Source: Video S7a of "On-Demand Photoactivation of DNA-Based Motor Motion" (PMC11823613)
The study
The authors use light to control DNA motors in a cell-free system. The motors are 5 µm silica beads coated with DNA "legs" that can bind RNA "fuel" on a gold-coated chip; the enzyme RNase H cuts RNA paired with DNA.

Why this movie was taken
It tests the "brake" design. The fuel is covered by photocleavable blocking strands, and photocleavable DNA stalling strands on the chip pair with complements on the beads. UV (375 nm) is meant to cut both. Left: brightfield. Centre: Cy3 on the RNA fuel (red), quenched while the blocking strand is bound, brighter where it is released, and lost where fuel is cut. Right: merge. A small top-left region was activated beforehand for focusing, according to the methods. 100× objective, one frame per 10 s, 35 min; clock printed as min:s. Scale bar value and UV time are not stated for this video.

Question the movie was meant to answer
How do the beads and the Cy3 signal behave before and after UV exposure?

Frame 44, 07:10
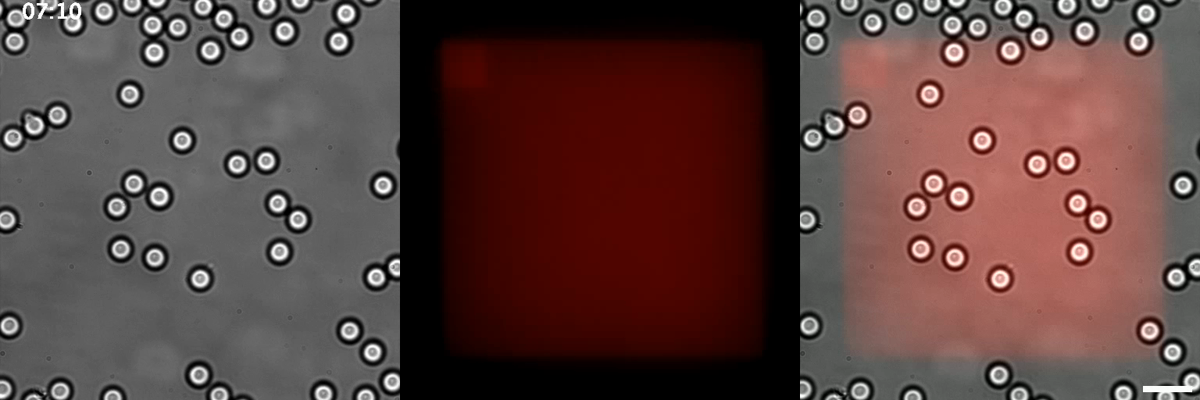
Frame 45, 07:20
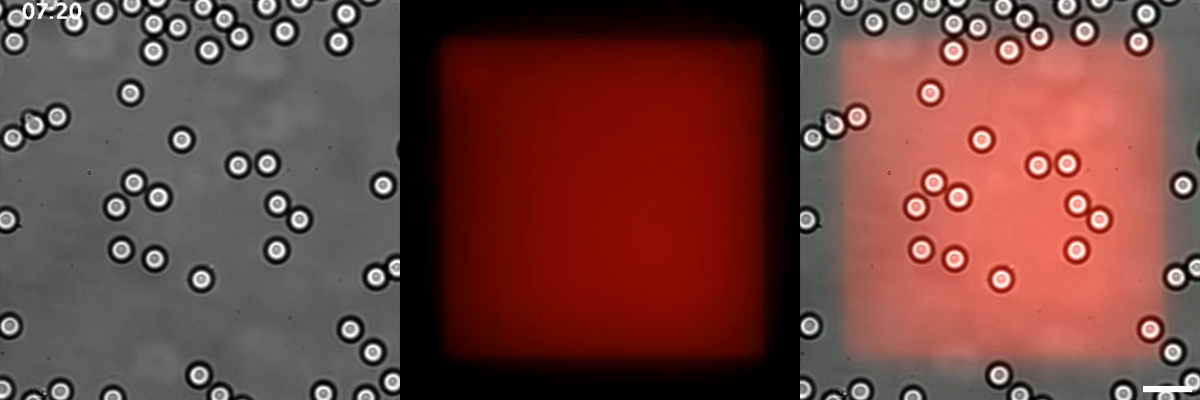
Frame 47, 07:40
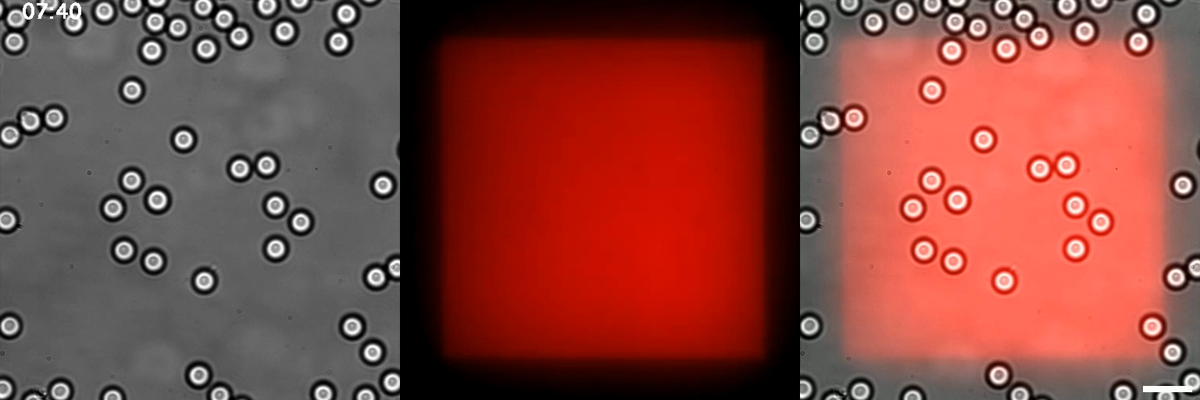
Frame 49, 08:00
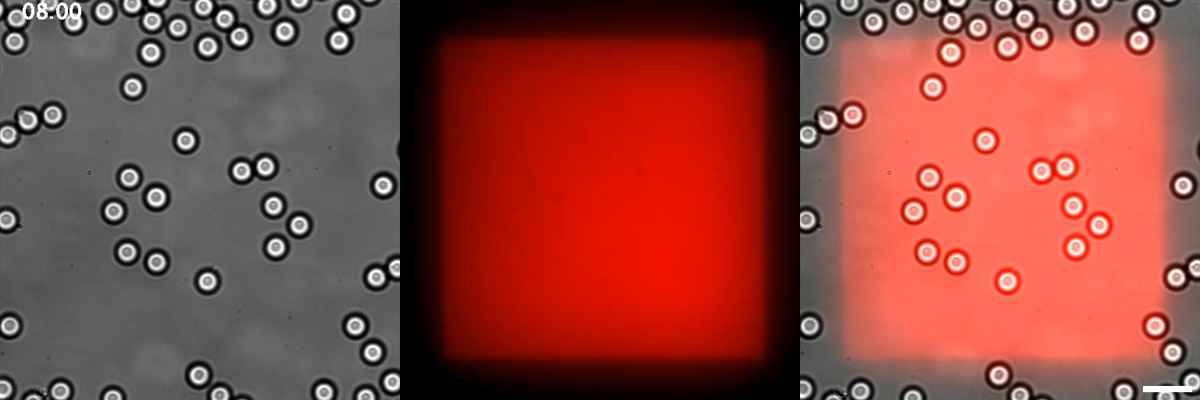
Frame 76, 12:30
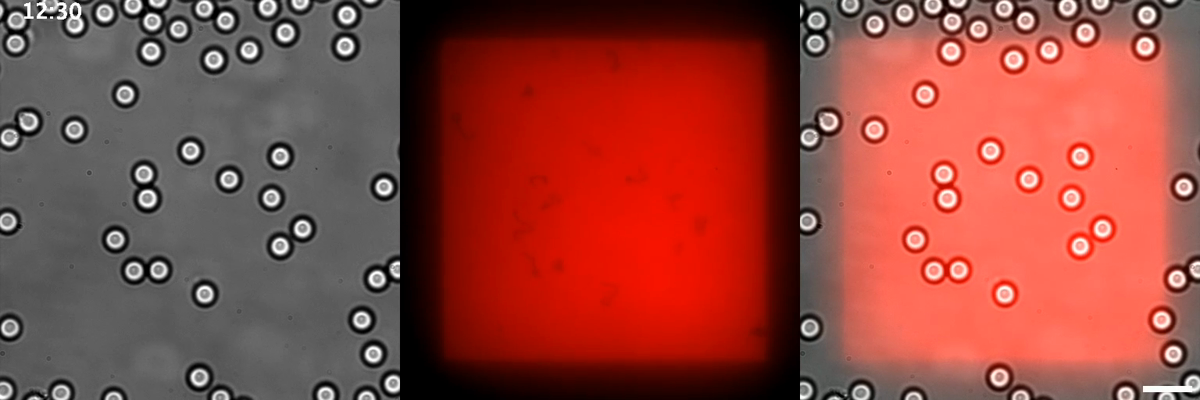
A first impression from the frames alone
Cy3 falls to about half after UV, yet the pre-activated square hardly dims beforehand, so simple bleaching may not explain the loss. Seen: the corner square looks equally bright from 00:00 to 06:50, with no evident fading. After the 09:00 peak, the whole lit field declines steadily to about half by 35:00, including areas no bead has visited. Inference: if imaging light bleached Cy3 at the later rate, roughly a sixth of the corner signal should have gone in seven minutes, which should be near or above visibility unless the display hides it. Other causes could be slow uncaging by imaging light that offsets bleaching in the square, blocker pieces or uncleaved blocker rebinding and requenching, UV-damaged dye, fuel leaving the chip, or cutting away from beads (for example by DNA legs shed from beads plus RNase H, or by a contaminating RNase). The notes call this bleaching without testing it against the pre-UV record.

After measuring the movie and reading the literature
Pre-lit square does fade before UV flash
The glowing fuel on the chip dims to about half after the UV flash, but the small square lit beforehand was already dimming by about a tenth in seven minutes, and the authors already put such dimming down to dye bleaching and to quencher strands drifting back.

The cause of the dimming cannot be settled from these files: there is no raw data with a dark offset and no movie without beads or enzyme. What can be settled is whether the pre-lit corner dims.

The motors run on Cy3-tagged RNA fuel kept dark by a quencher-bearing blocker. UV cuts the blocker and the square lights up. The first reader saw it fall to about half and doubted bleaching, because a small corner lit earlier seemed steady for seven minutes.

The fall is real: 7 of 7 regions end at 0.50-0.57 of peak. Fuel that no detected bead ever covered keeps 0.53-0.54 of its 9:40 level at every distance from bead paths. Similar dimming occurs in 5 of 5 other movies opened.

The steady corner is not real. It loses 11% before UV, too little to see by eye. Its rate, 0.0165/min (0.0133-0.0195), matches the same corner just after the UV peak, 0.0147 (0.0117-0.0178). No detected bead covered it. It also fades before UV in S7b, so in 2 of 2 movies with such a corner. The match with the early post-UV rate is 1 of 2, and holds only if the hidden display floor is small.

Several measurements go against plain bleaching. Over the whole post-UV period the corner rate is about 0.029/min in both S7 movies, above the 0.017 before UV. In S7b the pre-UV rate is about half the first post-UV rate, although beads passed over that corner and the brightfield level shifted. In S7a the rate roughly doubles after 15 min. That doubling is absent from S2, S3 and S7b, and accompanies sharper edges and brightfield contrast, so I read it as mainly focus; this is inference.

Evenness across distance argues against cutting near beads, but not against a well-mixed enzyme or strand. The corner more than doubled on its second UV dose, so blocked fuel probably remained there and slow release may have hidden part of its bleaching; also inference.

The paper already names likely causes. Captions of Figs 4 and 5 cite photobleaching. Supplementary Note 1 adds rebinding of quencher-bearing blocker, drawn in Fig. S11, with rise and fall plotted in Fig. S12b. Its stronger fall at 10% formamide suggests chemistry matters, but those runs were sequential and start at different brightness. Only the corner comparison is new, and it is inconclusive.

I conclude: mainly imaging bleach with focus drift and perhaps blocker exchange, about 65% likely; low interest.

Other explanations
1. Bleaching alone at one constant rate with a true display scale. Against: whole-period rate gap in 2 of 2 S7 movies. About 10%.
2. Rebinding of uncut BHQ2 blocker as the main cause. For: proposed by the authors; would be absent or weaker before much fuel is bare. Against: no faster loss near the blocked surroundings in S7a, S2 or S3; S7b is irregular (0.462-0.507). Weak test, since mixed strands would look even. About 12%.
3. Focus or display alone. For: S7a's rate change accompanies focus change; unknown floor. Against: steady fall in S2, S3, S7b. About 5% alone.
4. Cutting away from beads by shed legs plus RNase H, contaminating RNase, or fuel leaving the chip. Even loss at all distances (4 of 4 movies, within available pixels) argues against cutting tied to bead nearness, but not against a well-mixed agent. About 5%.
5. UV-damaged dye. Fig 2c shows a slight Cy3 fall beyond about 40 scans, so UV can cost signal during exposure; whether it speeds later loss is untested. About 3%.

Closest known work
PMC11823613 (source, opened): same post-UV decline, both causes named, plotted in Fig S12b. Left over here: only the pre/post corner comparison, which is inconclusive. PMC7871415 (opened, passages): time-lapse bleaching and its exponential correction in general; no DNA motors or quencher exchange. PMC13046739 (search opening only, not opened): RNA-fuelled DNA origami engine with RNase H; no Cy3 decay seen in the opening. PMC3893224, PMC9428881 (not opened): Cy3 brightness depends on neighbouring bases, not a bleaching test.

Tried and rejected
Four summaries of the corner: all fall 11-14%. Dropping the stepped last six frames: fading remains. Assumed floors 0-200: pre/post agreement holds only at low floors. Bead-path masking and distance bins: no dependence in unvisited fuel. Edge-to-centre trend: none in S7a, S2, S3; irregular in S7b. Reading S7a's doubling as chemistry: not seen in S2, S3 or S7b, and focus changes with it. Four literature searches: no separate study of this decay.

